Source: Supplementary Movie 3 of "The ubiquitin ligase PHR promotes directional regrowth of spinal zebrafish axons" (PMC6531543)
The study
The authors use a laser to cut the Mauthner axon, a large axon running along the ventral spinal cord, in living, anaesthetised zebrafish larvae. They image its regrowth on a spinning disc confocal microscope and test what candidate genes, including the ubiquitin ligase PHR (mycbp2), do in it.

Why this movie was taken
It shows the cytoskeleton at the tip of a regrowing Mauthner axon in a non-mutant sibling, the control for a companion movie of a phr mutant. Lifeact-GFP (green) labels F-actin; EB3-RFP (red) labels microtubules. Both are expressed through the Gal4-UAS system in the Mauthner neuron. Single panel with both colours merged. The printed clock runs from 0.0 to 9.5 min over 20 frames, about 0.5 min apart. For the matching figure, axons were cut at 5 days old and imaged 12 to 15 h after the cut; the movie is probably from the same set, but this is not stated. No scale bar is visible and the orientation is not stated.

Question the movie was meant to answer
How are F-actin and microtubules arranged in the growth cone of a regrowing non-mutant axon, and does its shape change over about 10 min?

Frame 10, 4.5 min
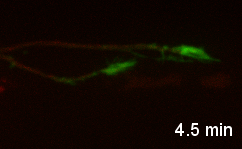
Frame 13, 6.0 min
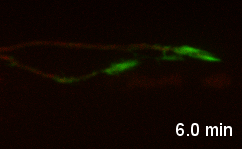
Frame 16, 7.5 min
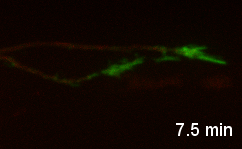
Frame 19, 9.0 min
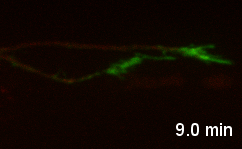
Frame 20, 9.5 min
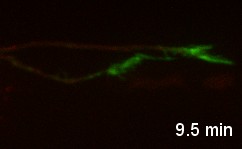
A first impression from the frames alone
Tip retracts briefly at 5.0 min as EB3 enters the spike, then advances steadily. Seen: the faint front of the leading filopodium holds position to 4.5 min, falls back slightly at 5.0 min, then gains a similar small distance in nearly every frame to 9.5 min. This refines the notes, which date the advance from 6.5 min: the tip only passes its old limit then, but steady forward movement seems to start at 5.0 min, when EB3 first lies in the spike. Known: growth cone advance is often stabilised when microtubules follow actin bundles. Inference: this may be a switch from a stalled filopodium to a sustained, microtubule-backed extension state, with the old thin filopodium lost and replaced. The near-constant pace also suggests stable engagement with the substrate. Slight field drift in the same direction adds to the apparent advance.

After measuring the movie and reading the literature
Growth cone body catches up with stalled filopodium
In one regrowing axon the tip seems to stall, dip and then advance, but the actin-rich body behind it was moving forward all along and simply caught up with a faint stalled filopodium, while the microtubule signal did not keep up with the tip afterwards.

The first reader saw the leading tip hold position, dip at 5.0 min as EB3 entered the spike, then advance steadily, and suggested a switch to microtubule-backed extension. The pattern is there in this one cone; the suggested switch is not supported. The decisive tests (microtubule perturbation, more siblings, faster sampling) cannot be run, so cause remains untested.

I registered the movie to the red patches, labelled distal-stump debris in Fig. 7a; the field drifts about 4 px toward the direction of growth. After correction the outermost tip hovers at 211-220 px to 4.5 min, drops 2-3 px at 5.0 min, and gains in 9 of 9 later steps, at 3.1-3.5 px/min. The dip is ordinary: the same faint filament fell 5 px at 2.0 min and jumped 7.5 px at 3.5 min.

The outermost tip is two structures in turn. Before 5 min it is a thin filopodium. Behind it, dense F-actin is already advancing: 2.97+/-0.34 px/min in the first half, 3.22+/-0.20 in the second. Five of twelve thresholds, those isolating dense actin, give this equality; lower ones follow the filopodium, and the highest stops advancing in the second half. The gap between tip and dense front closes from 23 to about 2 px at 5.0 min. A threshold-free measure agrees that the body moved all along, 1.96 then 1.54 px/min, but its leading 5 percent did speed up. So the stall-to-advance switch is mainly a handover, together with a real narrowing into a spike. In the phr mutant movie a receding filopodium and advancing dense front also converge, from 63 to 13 px, but complete overtaking is not shown.

EB3 does not fit the proposed role. Its front moves forward before 5 min, reaches furthest at about 6.5 min, then stalls or draws back (negative slope at 7 of 7 thresholds over frames 11-20, several within error of zero), while the tip extends at 3.0 px/min over frames 15-20; the gap grows from about 8 to 24 px. Bleaching is about 7 percent and bleed-through is negligible here. The spike also thins and dims, so loss of weak EB3 signal is possible, as are microtubules without EB3. Substrate engagement was not testable.

The source text passages, Fig. 7 and Supplementary Fig. 3 give static size and filopodium length only. Cones advance as a moving body in vivo, microtubules explore filopodia transiently, and EB3 dynamics do not distinguish extension from retraction in culture. What is left is a modest single case: an actin spike extending for a few minutes ahead of a stalled EB3 front.

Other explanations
1. EB3/microtubule entry switches a stalled filopodium into sustained microtubule-backed extension (first reader). For: EB3 reaches the spike near frame 11, at the break in outer-tip motion, and the leading 5 percent of actin speeds up then. Against: dense actin was already advancing; EB3 was advancing from before; after frame 14 EB3 stalls or falls back while the tip goes on at 3.0 px/min (frames 15-20). About 0.1; a brief priming role is not excluded.
2. Drift. For: about 4 px in the same direction. Against: about 3 px/min remains with three references. About 0.01 as the whole cause; it adds roughly 10 percent to the raw slope.
3. Dip at 5.0 min as a regulated retraction. For: present in every registration. Against: 1.8-3.3 px, inside earlier fluctuations. About 0.05.
4. EB3 loss from the spike is technical. Bleaching: shaft red falls only 22.9 to 21.3 counts over frames 10-20. Bleed-through: distal spike pixels with green 70-110 have red 16.0 against 15.5 background, so it did not create the early spike signal. Focus and thinning: green 4-12 px behind the tip falls from 126 (frame 13) to 69 (frame 20) and the spike narrows from 5-7 to 3-4 px, so some loss of weak EB3 by thinning or defocus is possible. About 0.25.
5. Microtubules remain in the spike without detectable EB3 (stopped plus ends or few polymers). Untestable; 0.3-0.4 given the stall.

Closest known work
Nearest: PMC6056669 (opened, passages): cultured mouse DRG cones with EB3; no microtubule polymerization parameter differed between spontaneously extending and retracting cones. Same: EB3 behaviour does not set the sign of advance. Differs: culture, comet level. Left as new: one regenerating vertebrate CNS axon in vivo in which an actin spike extends ahead of a stalled EB3 front.
PMC3823856 (opened, passages): Drosophila cones in vivo advance at about 20 um/h with docked mitochondria moving forward; describes protrusion, engorgement, consolidation. Same: steady movement of the body. Differs: species, marker, no filopodium/EB3 comparison.
PMC4485311 (opened, passages): review; pioneer microtubules transiently follow filopodial actin. Same: transient excursion.
PMC6225807 (opened, passages): model in which leading-edge microtubules engage the adhesion clutch; supports the first reader's mechanism in principle, but for turning.
PMC2114395 and PMC2173029: tried, not available. PMC5258718 and other Mauthner regeneration papers: search abstracts only.

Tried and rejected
First kymograph corridor missed the spike; redone in a check. Single-patch registration stuck at zero; redone with a proper simplex. Red thresholds 2.5 and 3.5 and a half-maximum front were unstable because background near the spike is about 3 counts; thresholds 10 and 12 break at gaps. Lower cone of Movie 3: front track jumped between frames, discarded. Movie 4 EB3 front rejected as a test because red rises with green. My first reading that Movie 4's dense lobe overtakes by frames 12-13 did not hold when measured and is withdrawn. A check was an empty test call.

